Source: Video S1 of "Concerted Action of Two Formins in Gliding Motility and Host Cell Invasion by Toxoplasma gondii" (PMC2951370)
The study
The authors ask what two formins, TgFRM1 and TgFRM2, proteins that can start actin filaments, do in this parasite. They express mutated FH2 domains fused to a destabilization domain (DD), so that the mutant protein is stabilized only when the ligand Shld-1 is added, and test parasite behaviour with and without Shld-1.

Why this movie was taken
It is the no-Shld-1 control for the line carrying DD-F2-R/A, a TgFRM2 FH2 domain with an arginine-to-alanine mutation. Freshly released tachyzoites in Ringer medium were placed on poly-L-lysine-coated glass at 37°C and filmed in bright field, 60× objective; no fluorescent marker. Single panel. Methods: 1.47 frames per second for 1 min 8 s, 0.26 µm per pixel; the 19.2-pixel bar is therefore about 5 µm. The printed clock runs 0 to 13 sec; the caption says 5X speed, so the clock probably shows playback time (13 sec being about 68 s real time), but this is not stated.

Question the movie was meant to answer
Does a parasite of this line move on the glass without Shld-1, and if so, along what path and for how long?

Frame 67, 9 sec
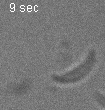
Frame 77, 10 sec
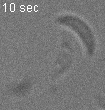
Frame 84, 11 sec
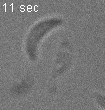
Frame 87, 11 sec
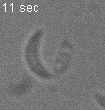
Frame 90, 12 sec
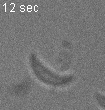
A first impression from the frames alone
The gliding cell slows at nearly the same place on laps 2 and 3, against the earlier conclusion that slow places do not repeat. Seen in frames: by rough eye tracking, the leading end slows sharply at about frames 67-71 and again at about 94-97, with its tip in almost the same spot and the body axis at nearly the same angle (turning drops to about 7-8 degrees per frame, then recovers to about 14-15). On lap 1 the same orientation (frames 29-34) shows only a moderate pace, and that track ran about a quarter of a body length further in on this side. Inference: a local patch of stronger adhesion lying under the outer track would fit all three laps. This weakens the summary's claim that a sticky patch is unlikely, at least for this arc. The slowings at 0-2 sec and at 7-8 sec are elsewhere and may still come from within the cell. Two coincident dips could be chance.

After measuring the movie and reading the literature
Gliding parasite slows twice near one spot
One Toxoplasma parasite circling on glass slowed at almost the same place on two of its three laps; a match that close is somewhat unlikely by luck alone, but with only two passes a sticky spot on the glass is neither shown nor ruled out.

What cannot be tested comes first: this is one cell, one movie and two passes over the track in question. None of the other four movies has repeated laps, and neither adhesion nor coating was imaged.

The parasite turns through 987 deg at about 1.85 um/s, in the 1.1-2 um/s range listed for Toxoplasma. Its speed is uneven, with a coefficient of variation of 0.49.

The reported coincidence is there. On lap 2 the cell falls from 7-9 to 2.5 px/frame, and on lap 3 from 12.5 to 1.8. The minima are 2.5 px (0.65 um) apart, with axes at 49 and 45 deg. Image noise gives about 0.2 px and 0.5 deg, so the gap exceeds noise but is about one frame's travel. Lap 1 passes 17-19 px further in at moderate pace. No frames are repeated, and body length holds through the dips.

Is it more than chance? The tests disagree. Replaying block-shuffled speeds along the cell's real path gives a match this close in 1-8% of cases, depending on how a dip is defined, and one within 4 px in 3-15%. The speed profiles in this arc also match, r = 0.86 (p = 0.007 if pre-specified). But the place was chosen after it was noticed, and a search over all same-angle windows gives p = 0.26. An angle-only test gave 33-76%; it ignores where the tracks run, so I give it less weight. There is no speed memory at one lap, and over all revisits the correlation is zero for the centroid. Of the two distinct slow places re-crossed in the same pose, one repeats (this one); the other was crossed at 1.1 and then at 5.1 px/frame.

The slow stretch is 9-12 px of path against a 45 px chord, so a patch would have to act on one body site. The leading end's match is better than the trailing end's (0.56 against 0.05), which suits a patch felt at the front. This is inference.

I lean to chance coincidence within slow-fast gliding (55%), with a local patch close behind (35%). Slow adhesion followed by fast movement is reported in circling malaria sporozoites, and matrix-fixed attachment in Toxoplasma in 3D.

The paper scores circling only as normal or abortive; Figure 5 plots percentages and Figure 2F shows trails left on glass in another strain. The supplement text has no speed analysis. Many laps on one track would decide it.

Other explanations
1) A local sticky patch (uneven coating or deposited material) under the outer lower-right track: about 35%. For: 2.5 px and 4 deg agreement, rare by chance on the real path (1-8%); r = 0.86; leading-end match better than trailing-end match (0.56 vs 0.05), as a patch acting on the front would give; lap 1 passes further in. Against: the slow stretch is only 9-12 px of path (18-24 deg) against a 45 px chord, so the patch would have to act on one body site (inference); it does not explain the other dips; the re-crossed slow place at steps 10/47 did not repeat, though that is elsewhere and does not refute a patch here.
2) Contact with the faint crescent-shaped body or small dark spot: about 5%. For: the rear passes near its lower tip. Against: lap 1 crosses the faint body around frames 33-38 at about 5-8.5 px/frame.
3) Irregular frame intervals: under 5%. Both ends slow together, as jitter would give, and it cannot be tested (the clock shows playback time). But jitter would not pick the same place.
4) Segmentation or tracking artefact: under 1% (0.18 px error against drops of 4-10 px).

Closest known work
Nearest opened: PMC12583564: Plasmodium sporozoites circling on glass show slow adhesion-site development followed by fast movement, visible in instantaneous speed plots (citing Munter 2009). Same: uneven circling speed. Differs: another parasite; no test of place in the passages read.
PMC12884444 (opened): in sporozoites, falls in peak traction are followed by speed peaks. Differs: Plasmodium on gels.
PMC9839348 (opened): Toxoplasma in 3D forms circular attachment zones fixed in the matrix, with speed changes and stalls. Differs: 3D, parasite-made zones, not revisited lap by lap.
PMC3323635 (opened): Babesia merozoites pause and vary speed; lists Toxoplasma at 1.1-2 um/s.
PMC5242020, PMC11631758, PMC4943629, all opened: gliding, actin-flow models and adhesion turnover; no place-locked slowing in the passages read.
Left as new: only one pair of dips at one place in one Toxoplasma cell, cause unknown.

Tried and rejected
Repeated frames: none. Tracking noise: rejected by re-rendering with fresh noise. Body bending during dips: none seen. Lap-period speed memory: absent. General place-locking: absent over all revisits. My first statement that such a match is expected by chance rested on an angle-only test; the path-true test did not support it and it is withdrawn. Tracking of moving cells in S2 and S4 was too poor to use. Needed but impossible here: more laps on the same track, frame times, adhesion or coating imaging. Searches in checks found no closer Toxoplasma 2D case.

